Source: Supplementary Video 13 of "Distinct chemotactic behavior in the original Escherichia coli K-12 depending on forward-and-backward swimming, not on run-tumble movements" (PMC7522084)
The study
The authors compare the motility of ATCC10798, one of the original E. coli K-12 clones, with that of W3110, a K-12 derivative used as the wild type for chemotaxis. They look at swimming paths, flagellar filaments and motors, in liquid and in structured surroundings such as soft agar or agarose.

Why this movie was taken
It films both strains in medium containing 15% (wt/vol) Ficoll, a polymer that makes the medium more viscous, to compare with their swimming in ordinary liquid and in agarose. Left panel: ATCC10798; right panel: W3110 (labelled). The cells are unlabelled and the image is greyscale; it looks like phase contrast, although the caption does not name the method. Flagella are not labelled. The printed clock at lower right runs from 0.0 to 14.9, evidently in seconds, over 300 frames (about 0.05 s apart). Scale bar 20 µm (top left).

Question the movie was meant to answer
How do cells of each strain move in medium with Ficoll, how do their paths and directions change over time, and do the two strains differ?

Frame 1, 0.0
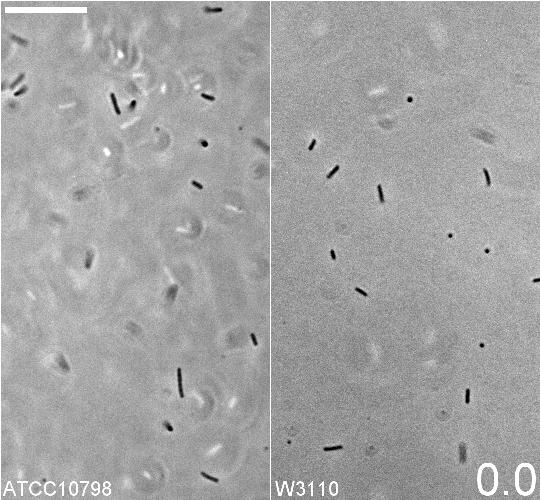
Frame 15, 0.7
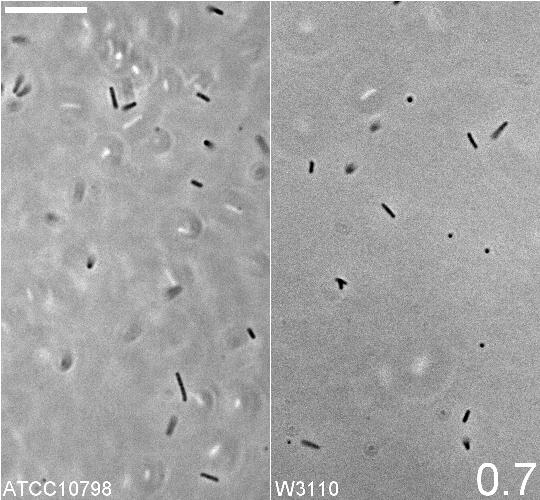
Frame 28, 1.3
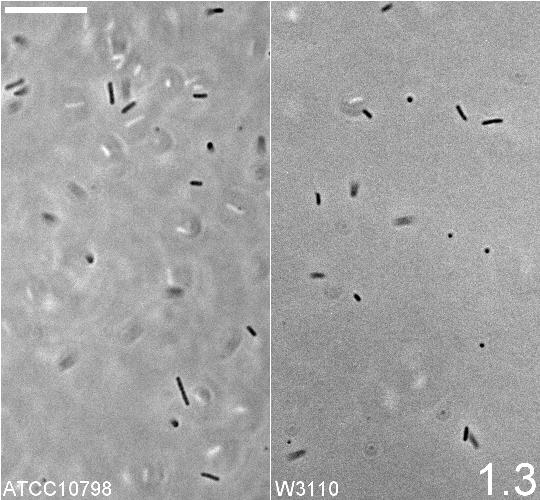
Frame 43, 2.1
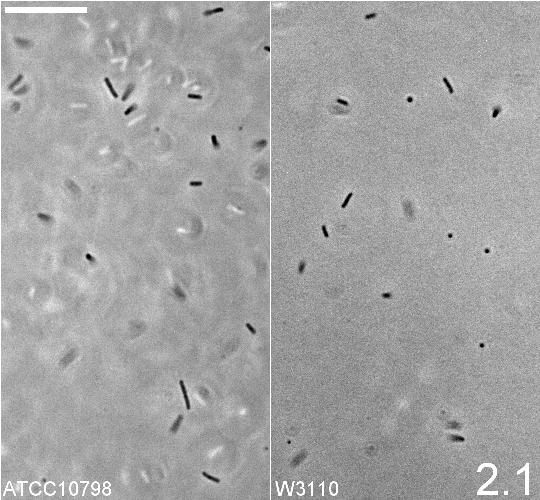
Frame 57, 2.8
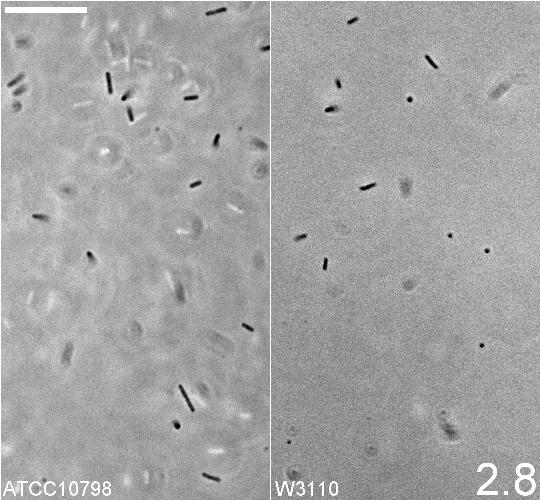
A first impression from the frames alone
Several W3110 cells run for about 4.5-7 s without a visible tumble. The notes credit the best cells with holding thrust for more than a second, but linking positions across intervals gives far longer runs. About 48 µm in 4.6 s, about 77 µm in 7 s, about 60 µm in 7 s, and about 51 µm in 5.6 s on a nearly straight line (my by-eye estimates, each near 8-10 µm/s). Bodies wobble but headings change only gradually. Established knowledge: E. coli runs in ordinary liquid typically last about a second, though cells vary widely. Other work cited in the notes reports that viscosity suppresses tumbling. The population therefore seems split between long uninterrupted runners and cells that tumble or reverse repeatedly in the same field. Inference: Ficoll load, wall proximity, or cell-to-cell CheY-P differences lengthen runs. Only cells staying in the focal plane can be followed this long, which biases the sample.

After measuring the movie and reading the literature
Long runs in thickened medium look ordinary
Four E. coli cells in thickened medium really do swim about 5–7 seconds without a sharp turn, but at least two of them turn sharply within the same track, the cells do not divide detectably into two types, and similar long runs occur in ordinary liquid.

What cannot be tested comes first. The only W3110 movie in plain liquid is too short and zoomed (8 tracks, 16 s), and height above the glass is not recorded. So why runs are long here is untested.

The runs themselves are seen. All four named cells swim for 4.65, 7.25, 7.2 and 5.55 s at 8.5–10.8 µm/s with no heading change above 39° in 0.3 s. Turns smaller than about 35–45° could be missed, and W3110 in liquid turns mostly by about 34°. The arc cannot be stretched back to frame 1, because the cell reorients at frames 3–11.

Two kinds of cells are not shown. Two of the four runners turn sharply, in focus, within their own tracks. A third probably turned just beyond the top edge (inferred). The fourth came into focus pole-first and then ran flat for 7 s; its earlier heading changes are too blurred to count. Over 30 tracks there are 0.50 sharp turns or stops per second, and differences between cells fit one shared rate (p = 0.35). In focus alone the figures are 0.40 per second and p = 0.34. Six runs of at least 4 s compare with 3.5 (1–7) expected, although at the strictest threshold the expectation is only 1.9 (0–4). Short tracks limit this test.

Whether Ficoll lengthens runs is unsettled. In plain liquid SHU102 turns more often than Ficoll W3110 (ratio 0.58, CI 0.35–0.93), less clearly once slow tracks are dropped (0.76, 0.47–1.24). Strain pYS10 turns equally or less often (ratio 0.96–2.12 over settings), and both strains show runs of at least 4 s. W3110 in agarose shows none. Published work reports longer runs in viscous polymer, so a Ficoll effect stays possible.

A wall is a reasonable helper. In 13 of 17 tracks the longer runs bend the same way (p = 0.049), but at the stricter threshold this is 10 of 15 (p = 0.30). Near walls in still liquid, published E. coli have mean runs of 1.94 s and 0.5 tumbles per second with a long tail, much like this movie.

I read the runs as the long tail of ordinary turning, followed easily because Ficoll slows W3110 to about 9 µm/s (32.5 in liquid), perhaps with help from wall and viscosity. In-focus 2D sampling biases the count. The paper says only that W3110 often reverses in Ficoll, and reports no run lengths. Long runs in polymer and near walls are already in print; what remains new is a few numbers from one movie.

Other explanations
(a) Viscosity suppresses turns. For: PMC4938119, run times 0.9 to 3.5 s with polymer, attributed to viscosity; lower rate than SHU102 in some settings. Against: not lower than pYS10, and the paper says W3110 reverses frequently in Ficoll. Untested in matched W3110. About 45% that it contributes.
(b) Wall proximity. For: shared curvature, rod settling into one plane, published near-wall runs of 1.94 s. Against: curvature not significant at the stricter threshold; height unmeasured. About 55% that it contributes.
(c) Two classes of cells, or CheY-P differences. Against: no excess dispersion in any setting; at least 2 of 4 named cells turn. Short tracks give low power, although the same test detects dispersion in pYS10 (p ≤ 0.017). CheY-P is not imaged. About 15%.
(d) Missed small turns. W3110 turns in liquid peak at 34° (Fig. 1d), below the 45° threshold. About 40% that some named runs contain one.
(e) Tracking artefact: under 3%.

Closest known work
Nearest: PMC4938119 (opened). E. coli in polymer solutions: fewer tumbles, nearly straight paths, run times 0.9 to 3.5 s, with viscosity as cause. Same: long smooth runs in viscous polymer. Differs: CMC, xanthan and PEG rather than Ficoll in the passages read; speed rises there; it has a buffer control.
PMC5082759 (opened): near a wall in still liquid, mean run 1.94 ± 1.96 s, 0.5 tumbles per s, long tail; close to the 0.40–0.50 per s here, without polymer.
PMC4659942 (opened): 2D slices reject most turns and mis-measure run length at least twofold.
PMC12442700 (opened): circular runs along walls between tumbles.
PMC8440544 (abstract only): load inhibits motor switching.
Left as new: only the numbers for W3110 in 15% Ficoll in this one movie.

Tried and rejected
Starting the arc at frame 1 (about 8 s): rejected, the cell reorients at frames 3–11. Counting the left-edge rod as a turner: rejected, its early events are out of focus. Saying that 3 of 4 named cells turn: narrowed to 2 of 4. Curvature counted per run (19 of 25, p = 0.015): replaced by per-track (13 of 17, p = 0.049), since runs of one cell are not independent. 'Ficoll has no effect on run length': not claimed, since the rate is below SHU102 in some settings. Direct W3110 liquid control: too few tracks. ATCC10798 Ficoll panel: 9 slow tracks, too few. Video 8 scale corrected from 168 to 164 px per 50 µm between checks.

